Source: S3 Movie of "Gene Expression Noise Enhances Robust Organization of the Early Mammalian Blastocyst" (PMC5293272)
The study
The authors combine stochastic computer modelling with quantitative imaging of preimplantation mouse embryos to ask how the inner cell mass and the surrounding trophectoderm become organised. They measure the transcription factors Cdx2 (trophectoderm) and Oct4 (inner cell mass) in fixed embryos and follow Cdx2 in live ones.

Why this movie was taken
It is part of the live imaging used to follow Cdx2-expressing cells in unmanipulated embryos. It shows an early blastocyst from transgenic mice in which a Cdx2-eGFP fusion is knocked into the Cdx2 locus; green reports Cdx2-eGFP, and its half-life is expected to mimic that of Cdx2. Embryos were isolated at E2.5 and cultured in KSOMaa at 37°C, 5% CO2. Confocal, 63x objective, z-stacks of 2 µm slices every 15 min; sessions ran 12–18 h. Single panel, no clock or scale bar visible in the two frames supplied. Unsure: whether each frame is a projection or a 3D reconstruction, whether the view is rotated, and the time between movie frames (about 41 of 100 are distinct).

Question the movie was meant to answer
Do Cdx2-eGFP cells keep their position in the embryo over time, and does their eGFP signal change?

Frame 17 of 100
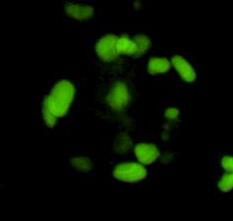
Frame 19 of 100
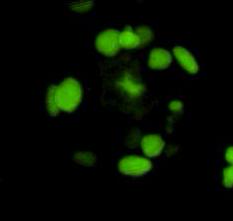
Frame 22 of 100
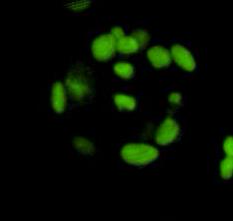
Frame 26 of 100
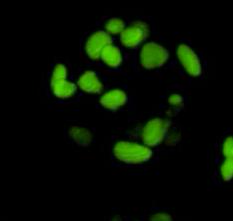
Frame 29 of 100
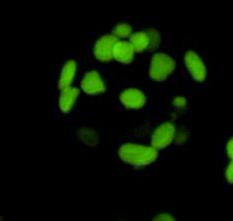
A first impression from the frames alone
Abrupt convergence of the rim nuclei, then slow re-expansion: possible partial blastocoel collapse. Seen: between frames 19 and 20 the upper nuclei move down, the lower-margin and lower-left nuclei move up, the elongated left-flank nucleus moves inward, and the right-flank nucleus barely moves. By eye from the contact sheets, the span from large upper nucleus to lower-margin nucleus falls by roughly a tenth in one step, and the left-right span by somewhat less. Nuclei outside the embryo hardly move, so stage drift alone cannot explain it. The span from the small top-margin nucleus to the lower margin then grows gradually through frame 28. The earlier notes described this interval only as rolling. Established: cultured mouse blastocysts undergo sudden cavity contractions followed by slow refilling. Inference: the embryo leaks or contracts and then refills, so movements read as rolling or migration may partly reflect cavity mechanics. The lower-right nucleus moves outward at the same step, so some roll or shear is also needed.

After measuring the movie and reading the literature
Growing mouse blastocyst seems to shrink suddenly, then re-expand
In one cultured mouse blastocyst the visible nuclei spread apart steadily, jump about 9% closer together between two consecutive movie frames, and then spread again, which probably reflects a brief partial deflation of the fluid cavity (not itself visible), a behaviour already known in such embryos.

The cavity is never visible here and no z-stacks are available, so fluid loss cannot be tested. What can be tested is whether the nuclei of this one embryo really come closer together.

A mouse blastocyst grows by pumping fluid into a cavity lined by trophectoderm. Here size must be read from the spacing of Cdx2-eGFP nuclei. From frame 1 to 19 the distance between a large upper nucleus and a lower-margin nucleus climbs from 106 to 128 px. In the single step to frame 20 it falls by 12%. Seven of seven tracked nuclei move toward their common centre and 17 of 21 distances fall; four rise. The size factor of that step is 0.907, against 1.000-1.017 in 18 of 18 earlier steps. The nuclear outline loses 10.6% of its area, in width and height. Growth then resumes: 116 px at frame 28, 125 px at frame 41. A second step at 28-29 is weaker.

The first reader was right about the abrupt convergence. But the right-hand neighbour's nuclei also shift, 6 px upward, so most of the true motion is the upper nuclei coming down. The early regrowth was overstated, because it used a newly divided nucleus.

Could the embryo simply roll? The compression is mostly vertical and the lower-right nucleus swings outward, so some roll is likely. A purely rigid body fits worse than one allowed to shrink, 1.28 against 0.46 px, and 1 of 48 simulated rigid bodies matched that gap. Turn angle and depth are not determined, so a roll is disfavoured but not excluded. For the second step it cannot be told apart (5 of 48). Neighbour spacing and nuclear sizes argue against a zoom change.

I infer a partial contraction, probably cavity deflation and refilling, at about 70%. If movie frames are the 15 min stacks, which is unverified, the fall took at most 15 min and the refilling about 5 h.

The step coincides with a left-flank nucleus entering mitosis and a central one in metaphase. But another mitotic entry brought no fall, and no mitosis is visible at the second step. The cause is open.

The passages and figures examined do not mention contraction, and S4 gave no measurable repeat. Collapse of mouse blastocysts is established (PMC12043133, PMC5383253), and PMC11906357 already notes that it hampers cell tracking. What remains is a caution for this movie: correct positions for embryo size before calling a displacement migration.

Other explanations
1. Rigid roll only, about 15%. For: vertical-only affine compression, lower-right nucleus swings outward, rigid residual only 1.3 px, real nuclei move individually so noise may be underestimated. Against: 7 of 7 nuclei inward, hull width also falls, 1 of 48 rigid simulations match. For the 28-29 step a roll is not distinguishable: 5 of 48 rigid simulations match.
2. Rearrangement or rounding around dividing cells without fluid loss, about 10%. For: a central nucleus is in metaphase and a left-flank nucleus loses its interphase form at frame 20. Against: nuclei on all sides converge and recovery outlasts the divisions.
3. Rendering or stage artefact, about 5%. Against: neighbour spacing and nuclear sizes preserved. For: the neighbour also shifts 6 px, so part of the raw displacement is drift.
4. Mitosis as trigger (sub-hypothesis of the best explanation): 1 coincidence (19-20), 1 mitotic entry without a fall (10-11, scale 1.000), 1 smaller step without a visible mitosis (28-29). The counts do not support it.

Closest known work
Nearest opened: PMC12043133 (passages): mouse blastocysts whose cross-sectional area rises and in some cases collapses; cites Niimura 2003, a time-lapse analysis of contractions in mouse blastocysts (not opened). Same: loss of size in culture. Differs: area and Na+ imaging, no nuclear tracking.
PMC11906357 (passages): says cavity expansion and collapse change mouse embryo shape and make tracking difficult, so uses isolated ICMs. Same: essentially the caveat inferred here.
PMC5383253 (passages): mouse; says collapse inside the zona is already recognised. Differs: hatching stage.
PMC6912163 (passages): lumen expansion and fate; no collapse measurement in the passages returned.
PMC6993166, PMC6993169 (abstract openings only): human blastocyst contraction and collapse.
Chan et al. 2019 Nature: not opened, seen as a reference; recalled from memory as linking mitosis, junction leakage and collapse. A lead only.
Left as new: only that this published movie appears to contain such an event.

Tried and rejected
Connected components merged touching nuclei; replaced by template tracking, watershed and hand-checked seeds. Unbounded rigid factorisation gave absurd depths. The bounded fit of a check suggested a 35-degree coplanar roll was needed; repeats in a check reach the same residual with 10-15 degrees, so that argument and the parallax argument from a check are dropped. Some rigid simulations in a check probably stopped in local minima (isolated improvements of 19-29 px2 against medians of 0.2-1.7), so 1 of 48 is approximate. Threshold-50 hulls at frames 9, 20, 21 and the threshold-30 hull at frame 10 include a neighbour's nucleus and are discarded. S4 kymographs were too coarse. The first script failed on an import.

